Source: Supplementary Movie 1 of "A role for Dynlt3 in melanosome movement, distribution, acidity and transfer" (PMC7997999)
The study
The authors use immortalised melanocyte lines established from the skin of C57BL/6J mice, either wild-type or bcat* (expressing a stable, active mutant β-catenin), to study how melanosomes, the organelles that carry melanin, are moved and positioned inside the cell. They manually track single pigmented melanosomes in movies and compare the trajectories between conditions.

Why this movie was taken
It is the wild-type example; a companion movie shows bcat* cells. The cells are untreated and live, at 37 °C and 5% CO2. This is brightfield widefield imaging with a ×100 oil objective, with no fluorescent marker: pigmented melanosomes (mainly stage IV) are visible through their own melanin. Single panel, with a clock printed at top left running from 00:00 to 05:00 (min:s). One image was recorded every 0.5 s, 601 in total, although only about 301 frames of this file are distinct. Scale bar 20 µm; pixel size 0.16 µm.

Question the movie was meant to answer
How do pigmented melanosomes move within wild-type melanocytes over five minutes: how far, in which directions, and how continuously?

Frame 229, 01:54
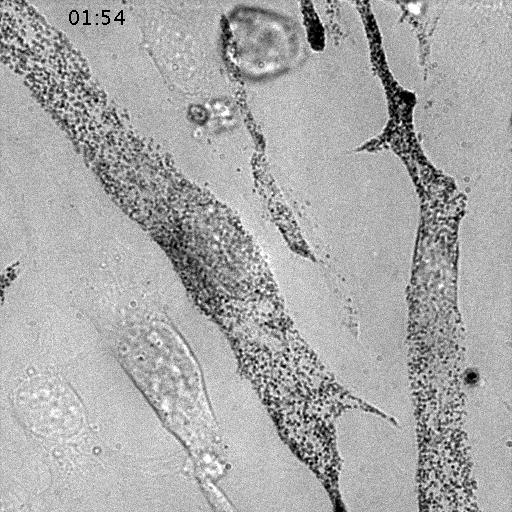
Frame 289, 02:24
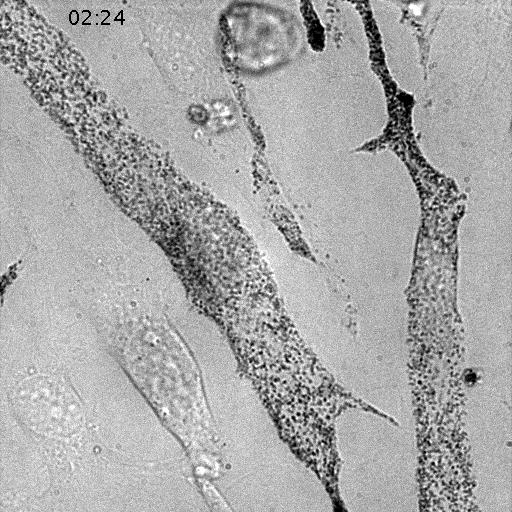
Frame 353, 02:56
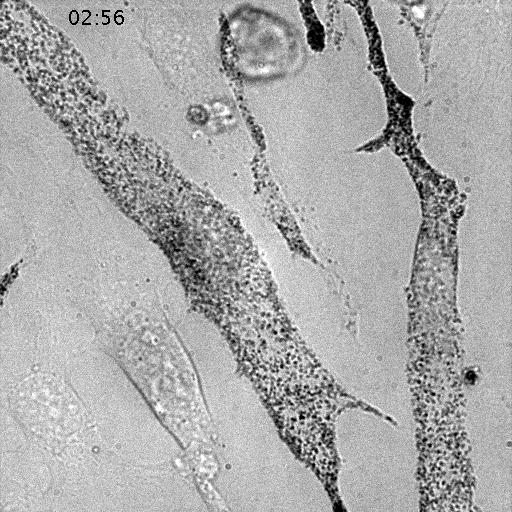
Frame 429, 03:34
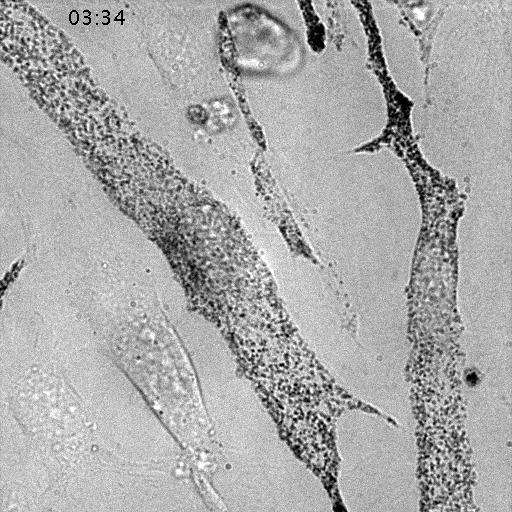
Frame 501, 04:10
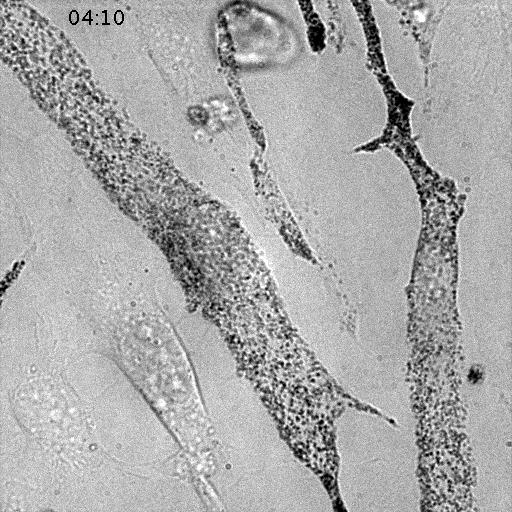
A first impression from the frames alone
A melanosome-poor neck forms within a pigmented process and persists, dividing its cargo into two compartments. Seen: the kink holds granules at first, looks pinched by about 01:54, and from about 03:34 to 05:00 is a thin pale neck in which no dark granule is seen. Pigment ends bluntly on the upstream side and a compact spot forms just below, then loosens. Faint edges still bridge the neck. Established: other melanocyte cultures shed melanosome clusters from dendrites. Inference: this could be an early constriction of a distal packet, a local cortical contraction that filters large organelles, or a thin strand under tension. Because the background treats transport as motor-driven, a geometric gate on cargo would be an extra control.

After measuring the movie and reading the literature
A pigment cell's arm thins and loses pigment
In one arm of one pigment cell, a short bend became about a third narrower and lost most of its pigment within five minutes, but traffic there is too sparse to say whether the bend blocked it.

The question that matters, whether the neck blocks melanosomes, cannot be answered from this movie. I tested it by counting granule crossings at the neck and along the rest of the same process with 12 tracking settings. Distinct granules crossing the neck fell from 4-5 in the first 400 frames to 0-2 in the last 200. That direction suits a gate, but against control lines P is 0.15-0.47 every time. Under the stricter criterion, 10 of 24 control lines also have no late crossing (same settings as), and in all settings one crossing still occurs late at the neck's upper edge. Membrane continuity, cytoskeleton and myosin cannot be tested.

What is seen is one event in one process of one wild-type cell. At a bend, pigment darkness falls from 211 to about 30 by frame 401, and the pigment outline narrows from about 2.3 to 1.3-1.6 um. Pigment increases on both sides and the kink steepens. Drift and splicing are excluded. Focus did change somewhat, and I give that a real share as a rival.

Several measurements weaken the first reader's description. The bend had a pale strip at the start. Weak spots and bridging lines remain to the end, so the neck is neither empty nor severed. Another stretch of the process loses pigment by the same factor. The outline is drawn by pigment itself, so part of the narrowing may simply be lost pigment.

Width gives no clear reason for exclusion. The paper's electron microscopy puts wild-type melanosomes at about 300 nm on average and at most about 660 nm long, under half the outline. One thinner thread in this movie holds granules in single file. A different kind of gap, at a process tip in the single bcat* movie, emptied and refilled, though that is not a matched control.

I favour a local shape change with a few granules moving out to either side, about 55%. The mechanical cause is inferred. A contractile filter, a focus effect and early shedding remain possible. Shedding is disfavoured because about 16 um of process lies beyond the neck and does not round up, while published shed clusters average 4.7 um.

The paper's motility figures, main and supplementary, pool single tracks and do not plot this; the supplement, read in full, does not mention it. What is left as new is a timed description of a single event.

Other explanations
1. Local contraction that filters large organelles (about 15%). For: timing, build-up on both sides, fall in crossings. Against: fall not distinguishable from controls; outline over twice melanosome length. Cytoskeleton inside could still leave less room. No marker.
2. Early constriction of a distal packet to be shed (about 10%). For: clusters are shed from human melanocyte dendrites. Against: about 16 um of process lies beyond the neck against 4.7 um published clusters; no rounding; bridge persists.
3. Neck lifts or twists out of focus (about 15%). For: measured focus change, steeper kink, growing bright rims, weak spots remaining. Against: pigment directly beside it darkens.
4. Two overlapping cells separating (about 5%). For: blunt ends, sideways offset. Against: early crossings, bridging lines.
Chance emptying without any shape change is included in the leading account; the second sparse stretch at y197-203 favours giving it weight.

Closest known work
Nearest opened: PMC7461560, human melanocytes forming and releasing clusters of 4.7 um along dendrites. Same: uneven pigment packets along processes. Differs: no rounded packet or release here. Left as new: only a timed description of one neck thinning and losing pigment.
PMC5133614 (opened): Rho-dependent blebs pinch off with one melanosome each, chick skin; much smaller.
PMC7565476 (review, opened): axons expand then constrict, by myosin II, as large cargo passes; original study not opened. Same idea, other cell, with markers.
PMC5660205 (opened): tension lowers axon diameter through actin, along the whole length.
PMC7997999 (source, opened): slow, paused movement, enough to allow a lasting sparse stretch.
PMC3425493 (opened by keyword, no match).

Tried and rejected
Correction to my first submission: I wrote that zero late crossings was the ordinary value and that none crossed most other lines. By a check, 8 of 19 non-neck lines had none, so it is common but not the majority; a check replaces that argument. I also wrote that no track crosses y150 late; with crossings timed directly, one does.
Spot detection in checks was invalid (differentiated along time with zero smoothing; same 37.9 blank peaks at every threshold). Rewritten frame by frame in a check (about 0.05 false spots per 300 px2). Blank maximum-depth control in a check is contaminated by a branch tip, not used. Gap rows in a check do not separate early from late. Some widths in a check are inflated by noise. Distal-tip motion is not monotonic and not used as evidence of stretching.

